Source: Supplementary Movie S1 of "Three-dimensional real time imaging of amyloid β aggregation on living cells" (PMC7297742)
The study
The authors add the Alzheimer's-related peptide Aβ42 to cultured neuron-like cells, film it with a fluorescent quantum-dot probe, and ask how the peptide and living cells interact over hours to days.

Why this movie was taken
It is part of the basic description of the peptide in the presence of cells. Rat adrenal pheochromocytoma PC12 cells were incubated with 20 µM unlabelled Aβ42 plus 30 nM QDAβ, a quantum dot coupled to Aβ40 that is incorporated into Aβ42 fibrils and so reports where the peptide is. Red is QDAβ fluorescence; no separate cell marker is mentioned for this experiment. Imaging was by confocal laser microscopy as part of a 3D time series; the frames show one panel, and whether it is a single plane or a projection is not stated. There are five frames, with a printed clock running from 0 h to 48 h. Scale bar 20 µm (from the matching figure).

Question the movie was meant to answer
Does the distribution of the labelled peptide change over 48 h with cells present, and if so, when and where?

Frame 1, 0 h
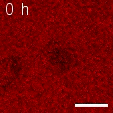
Aβ42 is a short, aggregation-prone peptide. In other work its monomers nucleate slowly, then elongate into β-sheet fibrils, with existing fibril surfaces seeding more. Here it shares the medium with PC12 cells, chromaffin-derived cells with neuron-like properties, whose membranes could bind the peptide, concentrate it and help it nucleate, and whose endocytosis could take it in. QDAβ joins growing fibrils, so a peptide that assembles should draw the probe out of solution into bright deposits. At 30 nM against 20 µM Aβ42, the probe is a sparse tracer, roughly one per several hundred peptides. The experiment asks whether, when and where that redistribution happens around living cells.

At 0 h the peptide is still dispersed: QDAβ fills the medium almost evenly, with only fine grain that is probably mostly detector noise, and no fibrils or clumps stand out. Small oligomers could be present, since they would be too small to resolve. Two dim patches, the central one about 10–15 µm across, are probably PC12 cell bodies excluding the probe, as intact membranes would before appreciable uptake; the size fits, but no cell marker confirms it. Neither patch has a bright rim, so the peptide shows no detectable accumulation at the presumed cell surface yet.

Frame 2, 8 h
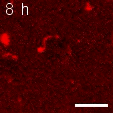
Within the first 8 h, Aβ42 has shifted from a dispersed to an aggregated state: QDAβ has dimmed across the medium to roughly half its starting display brightness and gathered into bright deposits. Nucleation followed by rapid elongation and seeding would do this. The 8 h gap hides any lag, but in a cell-free film from the same study, at 25 µM Aβ42, deposits emerged after about 3 h and had nearly levelled off by 9 h. Material settling out of view could add to the dimming. Bleaching is a weaker explanation, because quantum dots are photostable (PMC8685982), and it would not make deposits.

Some of the peptide has collected along the presumed cells. The central dim area now lies about 6 µm from its 0 h position, so that cell has probably moved. A curved strand, about 2 µm wide and ending in a clump, follows one side of it, with fainter signal opposite, and a short band borders the other dim patch. Single fibrils are only about 10 nm wide, so these are probably fibril bundles or peptide coating the membrane. The dim interiors show no clear uptake. Other deposits, including the largest, at least 6 × 8 µm, have no obvious cell beside them, so aggregates may also form in the medium and stick to cells later.

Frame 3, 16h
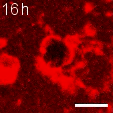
Aβ42 has built up mainly around the cells, much faster than in the first 8 h. The thin strand beside the central presumed PC12 cell has become a broken ring, about 3–4 µm thick in places and much thicker below, with clumps extending outward; this view alone does not show whether the peptide also covers the cell's top. Membrane-bound fibrils probably act as a scaffold, seeding growth and capturing aggregates. Signal in the medium has not fallen as the ring grew: it has risen by about a fifth to a quarter, though it stays well below its 0 h level. Simple withdrawal of free peptide from the medium would not do this, so much of the ring may be fibrils that settled or were gathered by cell movement, while the extra haze may be small suspended aggregates or blur from thick deposits. The enclosed area has darkened meanwhile, so a uniform gain in brightness does not explain the rise, although a shift in imaged depth could contribute.

The enclosed area, about 13 × 16 µm, is now clearly darker than the medium, which strengthens its reading as a cell still excluding the probe; small inward bulges could be surface deposits or early uptake. The other dim patch is now largely covered by a deposit at least 12 × 17 µm across. Peptide may coat that cell, have entered it, or have replaced it after it moved.

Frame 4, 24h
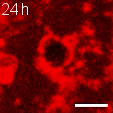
Aβ42 accumulation around the central presumed PC12 cell has slowed sharply: its QDAβ ring keeps nearly the same shape and thickness, with the gap on one side partly filled, after most of it formed between 8 and 16 h. Diffuse signal in the medium has fallen by roughly a tenth, so peptide or small aggregates are still leaving it without visibly thickening the ring. Depletion of growth-competent peptide could explain the slowing, as fibril growth in vitro plateaus when monomer runs low, but so could a shortage of loose aggregates to capture.

The persistent ring suggests a stable fibril coat. The enclosed area remains dark and the inward bulges have not spread, favouring surface deposits over progressive uptake, though weak internal signal could be missed.

Farther out, peptide is still being redistributed. Some outlying strands have thinned or broken into clumps, while a new deposit about 9 µm wide has appeared below the ring and a hazy patch more than 10 µm across has gathered in the medium beyond both cells, probably by settling, cell movement or drifting loose aggregates. The large deposit at the other dim patch now has a dimmer upper part with a brighter edge, which could be a cell under an uneven coat.

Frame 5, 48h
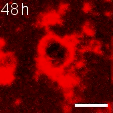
Aβ42 has kept consolidating around the central presumed PC12 cell, so the near-halt at 24 h was not a final plateau. Its QDAβ coat is now an unbroken ring, thickened from about 3–4 to 5 µm on its thinner side, a modest gain over 24 h compared with the burst between 8 and 16 h. Diffuse peptide nearby has faded by a further fifth or so while the coat grew, which fits fibrils capturing loose aggregates, perhaps with residual elongation.

The authors' rotating 3D view of this field at 48 h shows the ring as a wall roughly 10 µm tall, and its caption reports no aggregates on top of the cell. The peptide therefore forms an open collar around the cell's sides rather than a closed shell.

A new deposit about 12 µm wide now joins the coat by a thin bridge, the hazy patch in the medium has gone, and the 24 h deposit below has given way to a narrow strand. Several outlying clumps have stayed put, so cell movement or local gathering is likelier than drift of the whole field.

The coat has also encroached inward: the dark area is about a third smaller, with faint signal in its lower part. The cell may have shrunk, the collar may have thickened or leaned inward, or peptide may be entering or lie beneath the cell; peptide resting on top is unlikely. This weakens the earlier case against uptake, and nothing here reports viability.

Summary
Aβ42 peptides assemble into fibrils, and QDAβ joins them as a sparse tracer, so bright deposits report where peptide has gathered. Around cells, membranes and existing fibrils can act as surfaces for nucleation, growth and capture. At 0 h the peptide was dispersed, with two dim patches that were probably PC12 cells excluding the probe; in a companion film, brightfield images show that such dim patches are cells. By 8 h the diffuse signal had roughly halved, and discrete deposits had appeared, some as thin strands beside the presumed cells. The largest visible change came between 8 and 16 h, when peptide formed a broken ring around the central presumed cell and a large deposit covered the other dim patch, while the medium grew slightly brighter rather than dimmer. At 24 h the ring was almost unchanged, while peripheral deposits were rearranging. By 48 h it had closed and thickened, a new deposit adjoined it, and its dark interior had shrunk. The authors' 3D view at 48 h shows an open collar around the cell's sides, with no aggregates on top. Assembly probably dominated early, with capture of aggregates contributing more later, but the movie cannot separate the two.

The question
Yes, the labelled peptide redistributes over 48 h. The movie answers when and where clearly for this one field, at the resolution of its sampling. Peptide goes from dispersed (0 h) to scattered deposits (8 h), then concentrates around the central presumed cell (16 h). The 24 h frame shows a near-pause there, and 48 h a further, smaller gain. Timing varies between fields: in a companion film at the same 20 µM, deposits beside a PC12 cell appeared only at about 13–14 h and ringed it within a few hours. Whether cells cause the pattern is not answered here. Deposits away from obvious cells, and a cell-free companion film at 25 µM in which aggregates rose from about 3 h and nearly levelled off by 9 h, show that cells are not required for aggregation; that film is not a matched control for location or rate. No cell marker was used. Bright deposits look saturated, so their spread is readable but the amount of peptide is not.

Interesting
1. The thickest part of the ring at 16 h lies where almost no deposit was visible at 8 h, whereas the early strand lies on its thinner side. Capture of aggregates may therefore outweigh growth from the first visible deposit. Another candidate is an active protrusion on the thick side, since the authors' caption to a companion 3D film reports promoted aggregation where protrusions form. Confidence is low to moderate, because no protrusion can be seen here. Frequent z-stacks with a membrane or actin marker, or washing out free peptide at 8 h, would test this.

2. The central dark area shifts by roughly 5 µm between 0 and 16 h, mostly before 8 h, then the ring barely moves for 32 h. PC12 cells need not be this still: a companion-film cell moved about 18 µm within 3 h, then stayed almost in place from about 15 to 25 h. In brain endothelial cells, Aβ42 aggregates anchor cells to the plate and movement stops once they are covered (PMC8685982). The collar might restrain this cell in the same way, or the cell might be unhealthy or dead. Confidence is moderate that it stops and low on the cause. Membrane and viability dyes, with untreated cells tracked alongside, would help.

3. The dark interior shrinks by about a third between 24 and 48 h, with faint signal in its lower part. This could be cell shrinkage, uptake, an inward-leaning collar or peptide beneath the cell; the 3D view argues against peptide on top. Uptake deserves testing, because in a companion projection film probe puncta overlap a labelled PC12 cell within 3 h, although overlap in projection does not prove entry. Confidence is high that the area narrows but low on the cause. A membrane marker, lysosomal dye and surface quenching of QDAβ would distinguish these.

